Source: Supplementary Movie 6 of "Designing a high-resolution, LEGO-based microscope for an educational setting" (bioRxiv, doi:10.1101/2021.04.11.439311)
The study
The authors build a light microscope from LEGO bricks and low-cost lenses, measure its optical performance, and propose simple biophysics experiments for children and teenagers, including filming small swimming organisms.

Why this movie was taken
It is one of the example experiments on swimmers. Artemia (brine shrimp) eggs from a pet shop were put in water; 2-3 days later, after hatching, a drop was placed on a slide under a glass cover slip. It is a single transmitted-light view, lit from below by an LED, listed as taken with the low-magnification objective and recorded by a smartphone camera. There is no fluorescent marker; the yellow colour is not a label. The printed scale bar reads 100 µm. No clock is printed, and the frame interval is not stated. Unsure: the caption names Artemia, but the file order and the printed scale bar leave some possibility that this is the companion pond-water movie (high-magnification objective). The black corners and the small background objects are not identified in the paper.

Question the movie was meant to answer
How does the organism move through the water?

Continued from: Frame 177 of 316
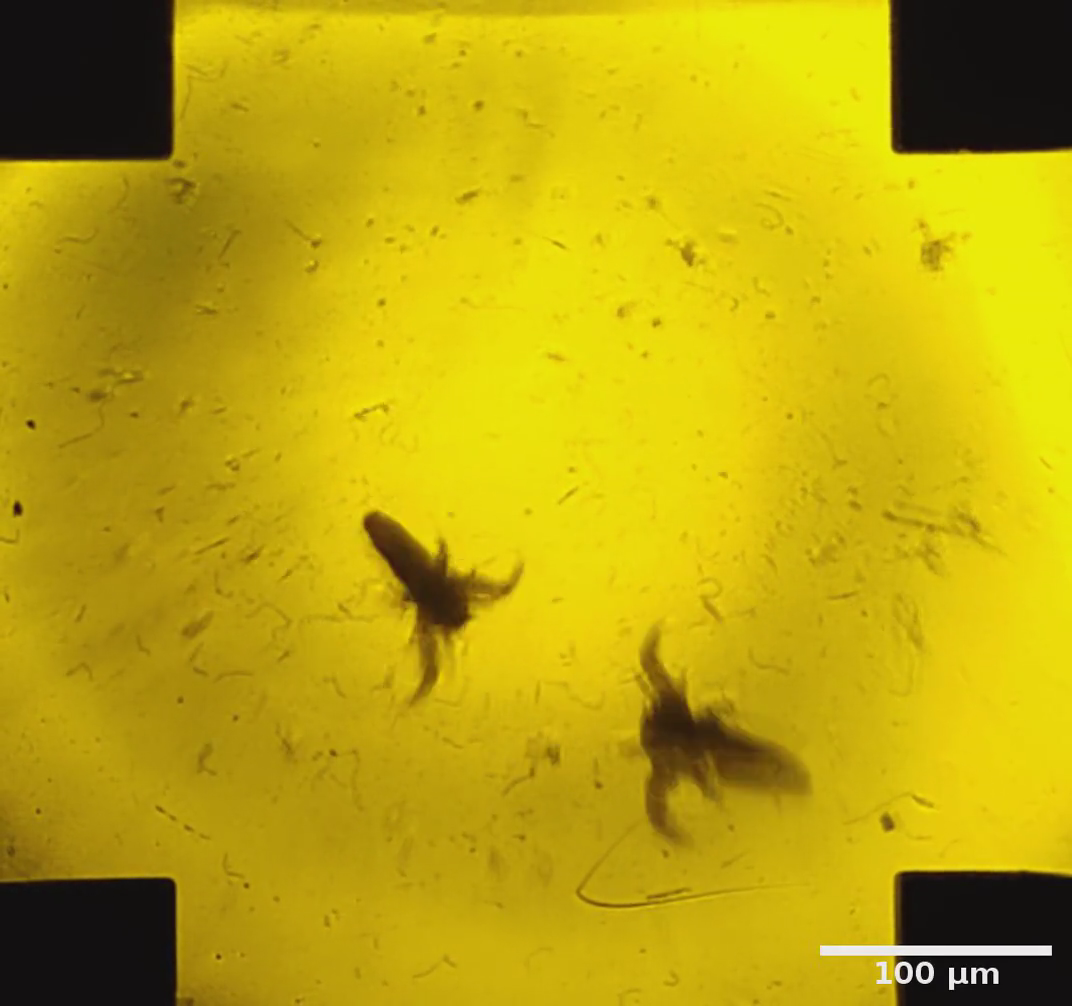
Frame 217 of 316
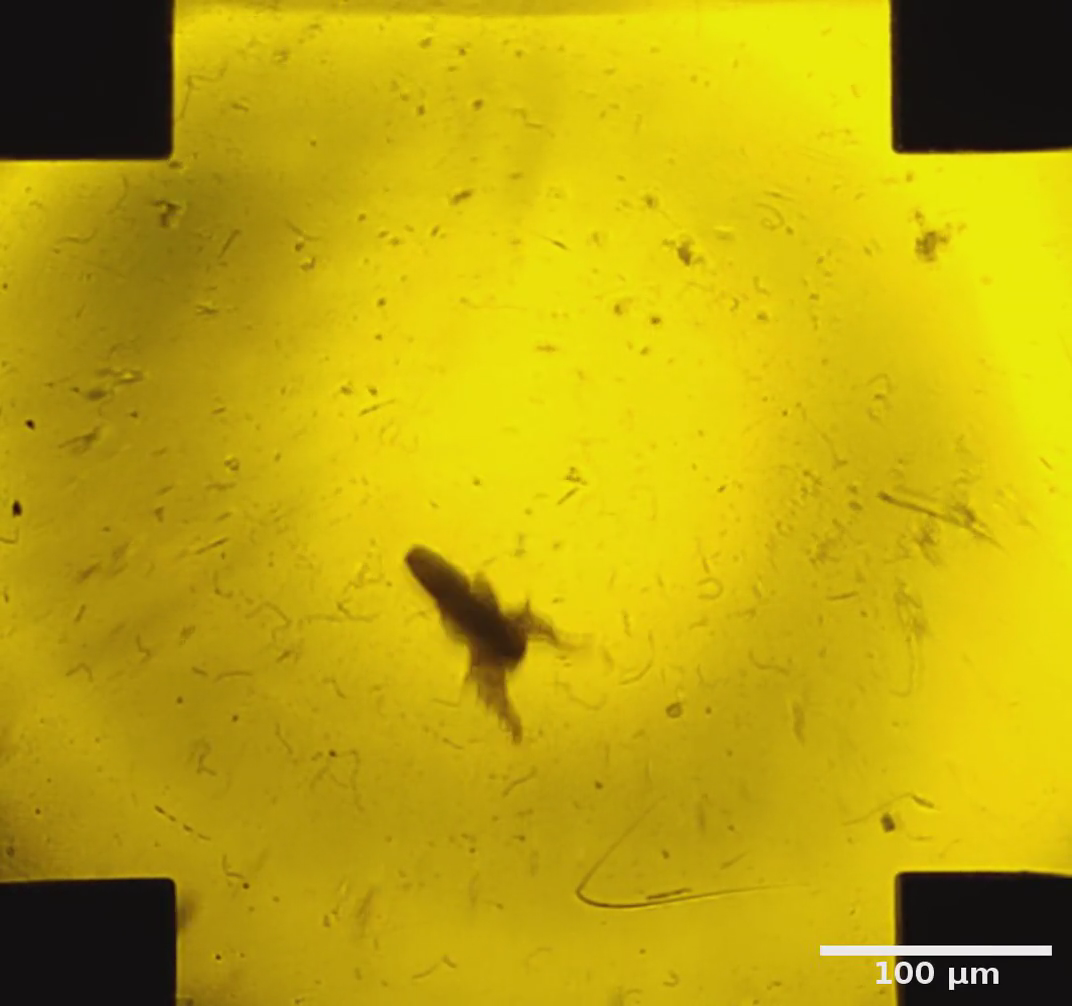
One larva stops looping while the other loops faster than before, so the bias belongs to each animal's own rowing. The neighbour swings only another 50–60° clockwise, then rows out head-first over the near edge, gaining about two body lengths with little change of heading.

The remaining larva turns about 3.6 circles clockwise in these 40 frames, roughly one lap every 11 frames, on loops less than a body length across. It rotates by about 30° per frame on average, too fast for widely spaced views to count its laps. It turns with its antennae forward, curved back or uneven, so no single pose explains the rotation. Turning alone, it no longer needs a neighbour's push.

Its trunk looks broad and smeared whenever a lap carries it toward the near edge, even between frames with no heading change, while the debris there stays sharp. It is therefore probably dipping or tilting out of focus on that side of each lap.

The antennae show ragged, feathery edges, probably bristle fringes, so I was too firm in calling bristles too fine to see; their spreading and folding remain unresolved. A round particle stays put as the larva passes, so it is probably stuck or outside the flow.

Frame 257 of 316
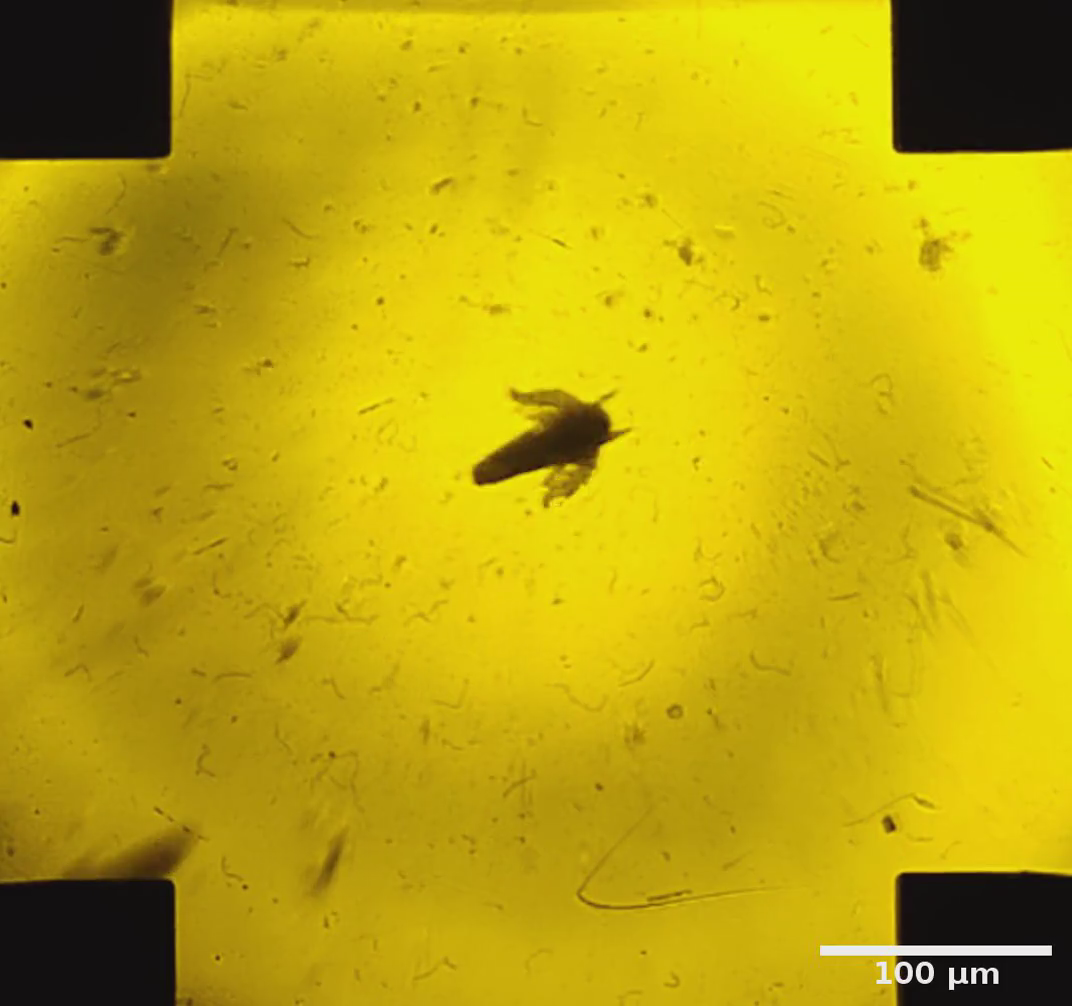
The remaining larva keeps looping clockwise but relaxes its turn. It makes about 1.8 circles in these 40 frames, half its earlier rate, while its forward progress per frame rises by about a quarter, so each lap widens from under one body length to about two. A bias this long-lasting with no neighbour nearby probably comes from its own stroke balance, set by nerve and muscle output or by a small left-right difference in the limbs. That it can halve while the animal rows on favours a setting that the larva adjusts over a rigid defect.

The turn is spread through the stroke cycle: the larva rotates with its second antennae reaching forward, curved back almost as mirror images, or folded along the trunk. Whole beats may fall between views, so I cannot assign rotation to one half-stroke. The loop is not closed in place; rowing still carries the larva inward. It blurs again on the near-edge side of each lap.

Loose debris on opposite sides shifts outward rather than circling with the larva, again arguing against flow turning it. A blurred body appears intermittently at the near corner, probably another larva out of focus.

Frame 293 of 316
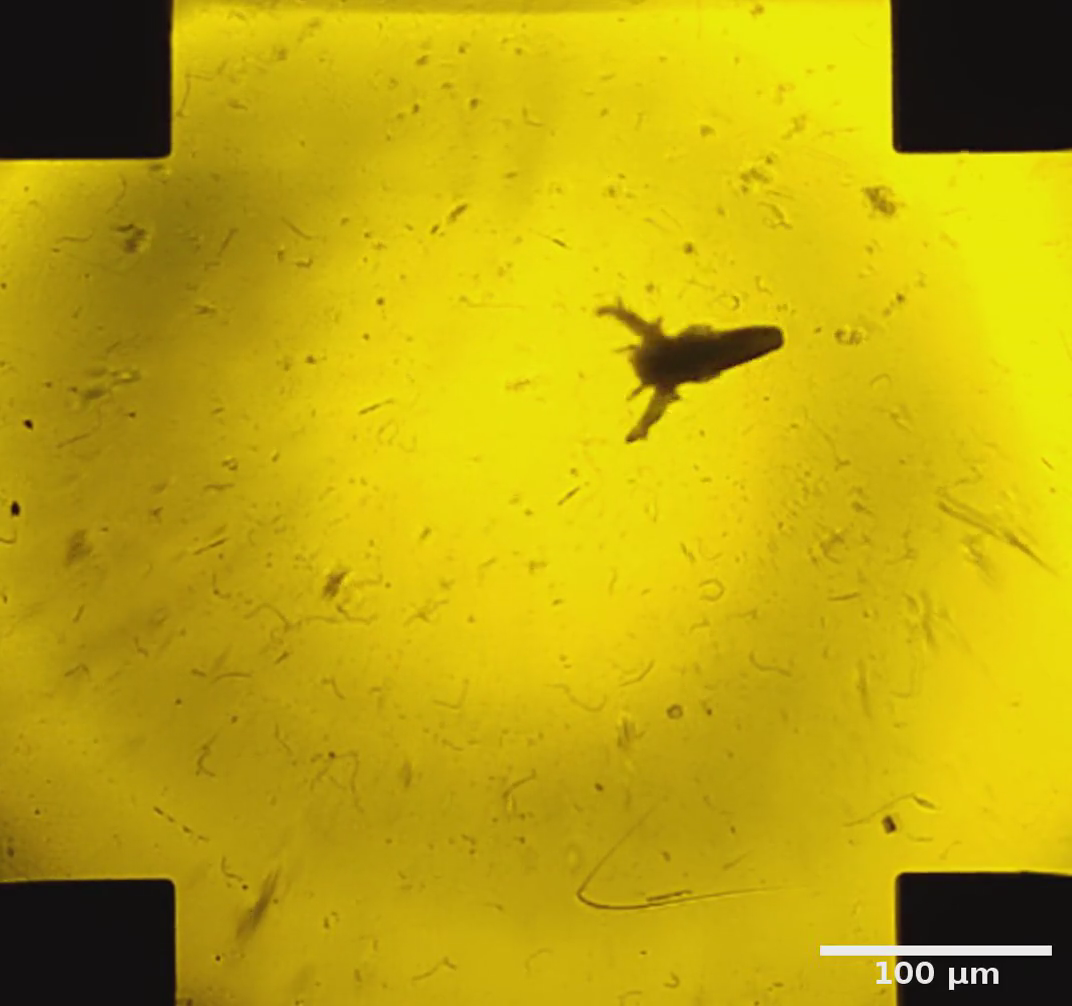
The steering bias weakens and gives way to travel. The mid-field larva makes one more clockwise circle, mostly before frame 271, then rows almost straight for about two body lengths and disappears behind the dark corner at the far edge. Its stroke balance therefore probably shifted toward symmetry, though no cause is visible. Three frames later a larva emerges head-first from behind the same corner, so it is probably the same animal, turned further round while hidden. It advances well over a body length and veers only moderately.

The blurred body I noted sharpens into another larva. It rows in head-first, swings clockwise through about half a circle, and leaves by the same side, so it probably crossed the focal depth while making its own about-face.

The second antennae look broad when swept back but narrow when forward. This fits bristles spread on the power stroke and folded on recovery, although viewing angle and blur could widen them. A loose clump shifts more than half a body length sideways as the emerging larva's antenna comes alongside, then barely moves after it leaves, again showing brief, local stirring.

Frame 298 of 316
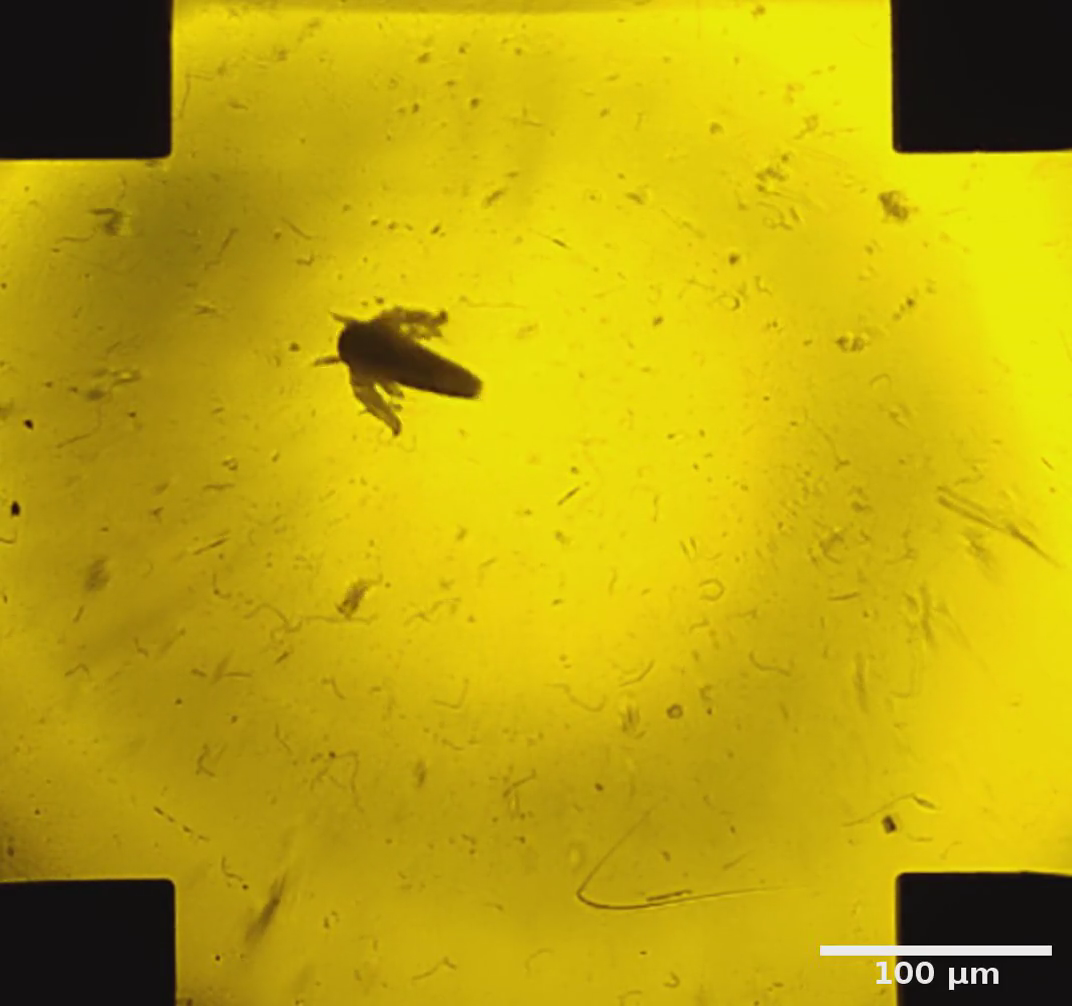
The larva is now travelling rather than looping, covering about two body lengths toward the opposite side. It gains about half a length between two views with both second antennae forward, so at least one power stroke went unsampled. It then surges about 0.6 length to a swept-back view, slips back about a tenth as the antennae reach forward, and gains over half a length in each of the last two views as they spread sideways and sweep back. The small slip falls in one of the intervals that capture less motion, so it does not show that recovery has become cheaper. The good progress more probably reflects a straighter course, with left and right strokes better matched.

The larva's course bends slightly one way, then about 40° the other. That second bend builds mainly during surges and pauses during the slip. Yet the inner antenna ends nearer the trunk than the outer, so sweep angle alone does not explain steering.

A speck beside the larva's track, probably the same one throughout, ends about a third of a length farther back, consistent with water driven rearward.

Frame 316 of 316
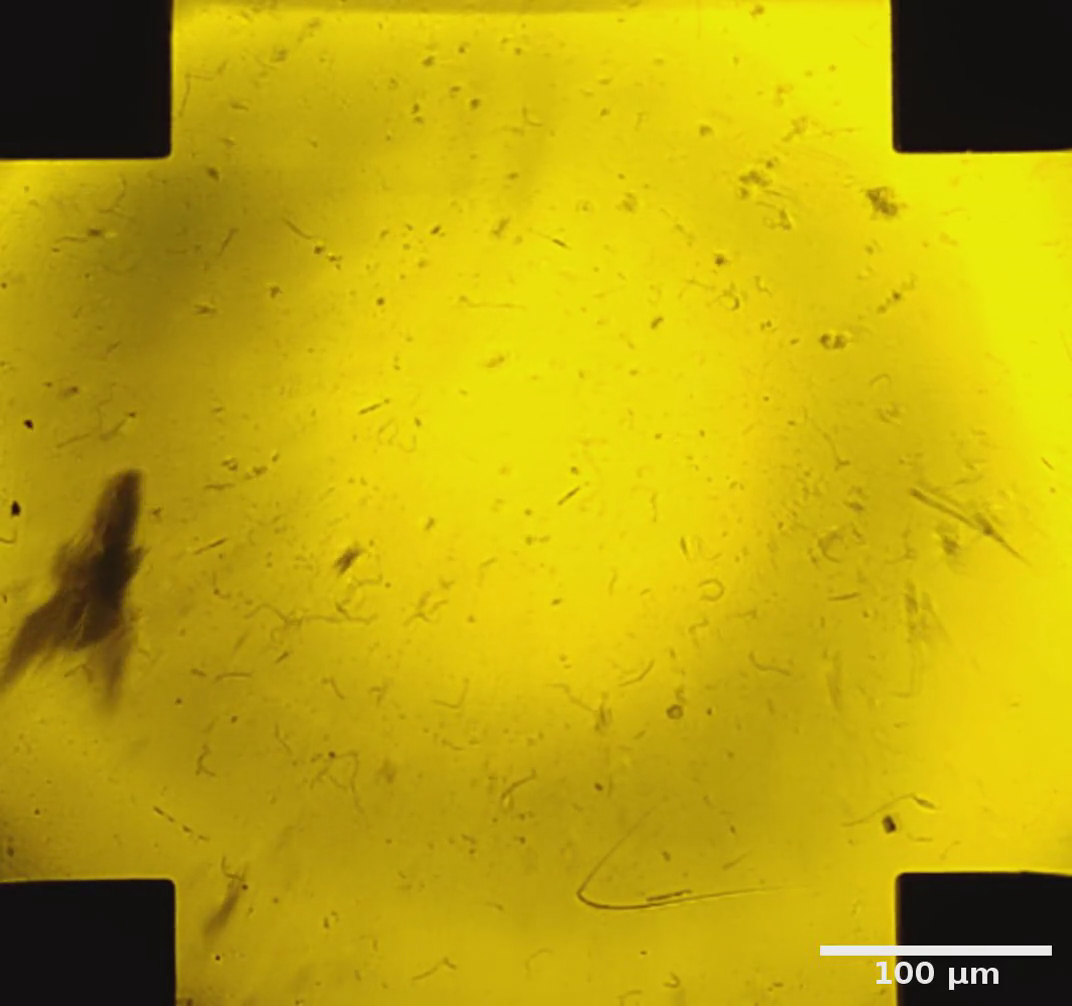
The departing larva keeps its travel mode, while another larva shows the steering mode, so the two ways of rowing appear side by side. The first gains up to about 0.7 length per frame on its surges and almost nothing between them, and leaves head-first by about frame 308 with only small wobbles. Its second antennae reach sideways and forward in one view, yet little slip is seen, so whole power strokes probably fell between samples.

The second larva rows in from the side by which the blurred larva had left, so it may be that animal returning. It turns clockwise by about 135°, mostly after frame 306, while its head moves slowly and its trunk swings round. Midway, its outer antenna seems folded against the body while the inner one stands off, which fits a stronger outer stroke. It is blurred, probably at another depth, so this is tentative.

Two loose clumps vanish from their places as the larvae pass, probably stirred away. Distant debris also drifts, so bulk flow contributes. Overall, the larvae move by pulsed antennal rowing, and small stroke imbalances probably set their course.

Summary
The swimmers are probably Artemia nauplii, which row with their large second antennae while the limbless trunk stays mostly straight. As the antennae sweep back the body surges, often by half a length or more. As they reach forward it gains little or slips back, by up to almost half a length, because viscous drag opposes the recovering limbs. Unequal half-strokes leave net progress.

The larva present at frame 1 made repeated clockwise turns and left by about frame 194 after some 5.5 circles. Another entered at about frame 90 and turned clockwise for nearly 12 circles by frame 257. It looped alone after frame 194, fastest at frames 177–217 (a lap every 11 frames), then on wider, slower loops, and travelled behind the far corner by frame 279. A third larva turned anticlockwise through more than a circle (frames 65–113), and a fourth travelled without looping (frames 53–94). A larva that emerged from the same corner, probably the long looper, then crossed the field in pulses (frames 283–308) while another turned at the edge. Small left-right stroke differences probably set these courses. Times are frame numbers, since the interval is unknown, and whole beats may fall between views.

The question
The movie answers this largely. The larvae row in pulses with their second antennae, head leading. The best evidence is one larva at frames 59–72, which gained 0.55–0.85 of a length with antennae back and lost 0.25–0.45 with them forward, for six beats in a row. Copepod nauplii also slip backward on recovery (PMC3480368). Loose clumps and specks shifted rearward (frames 79, 98 and 298) suggest that the limbs drive water back, although limb contact contributes. Steering is less clear: unequal antennae accompany some turns (frames 94–123), but other turns occur with nearly mirror-image limbs. In copepod nauplii, turns come from opposed or slightly asymmetric strokes (PMC3480368). Beat frequency, true speed and bristle action cannot be measured, because the frame interval is unknown and uneven, and the printed bar makes the bodies implausibly small for Artemia (about 430 µm; PMC1687188).

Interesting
1. Each larva seems to have its own turning bias. Two kept a clockwise bias for many laps and another turned anticlockwise in the same water, so shared flow is an unlikely cause. The longest looper later halved its turning rate and then travelled, which makes a rigid limb defect less likely. A nervous steering state, a roll that changes how the strokes project, or the nearby glass could explain it. I am confident of the looping and its senses but not of its cause. High-speed filming of single larvae in shallow and deep chambers, with controlled light, would separate these.

2. A larva keeps only about half of each power-stroke advance (frames 59–72). Smaller slips, near a tenth of a length (frames 101 and 296), fall in intervals that capture less motion, so they are not good evidence that recovery is adjusted. I am confident of the large slip but not of its variation; tracking body and limbs through complete beats at several water viscosities would test it.

3. The second antennae have ragged edges and look broader swept back than forward (frames 217–221 and 293–298). Spreading bristles could raise power-stroke drag, as in copepod nauplii (PMC3480368), but tilt or blur could look the same. I am unsure; high-magnification, high-speed imaging of tethered larvae with tracer beads would test it.

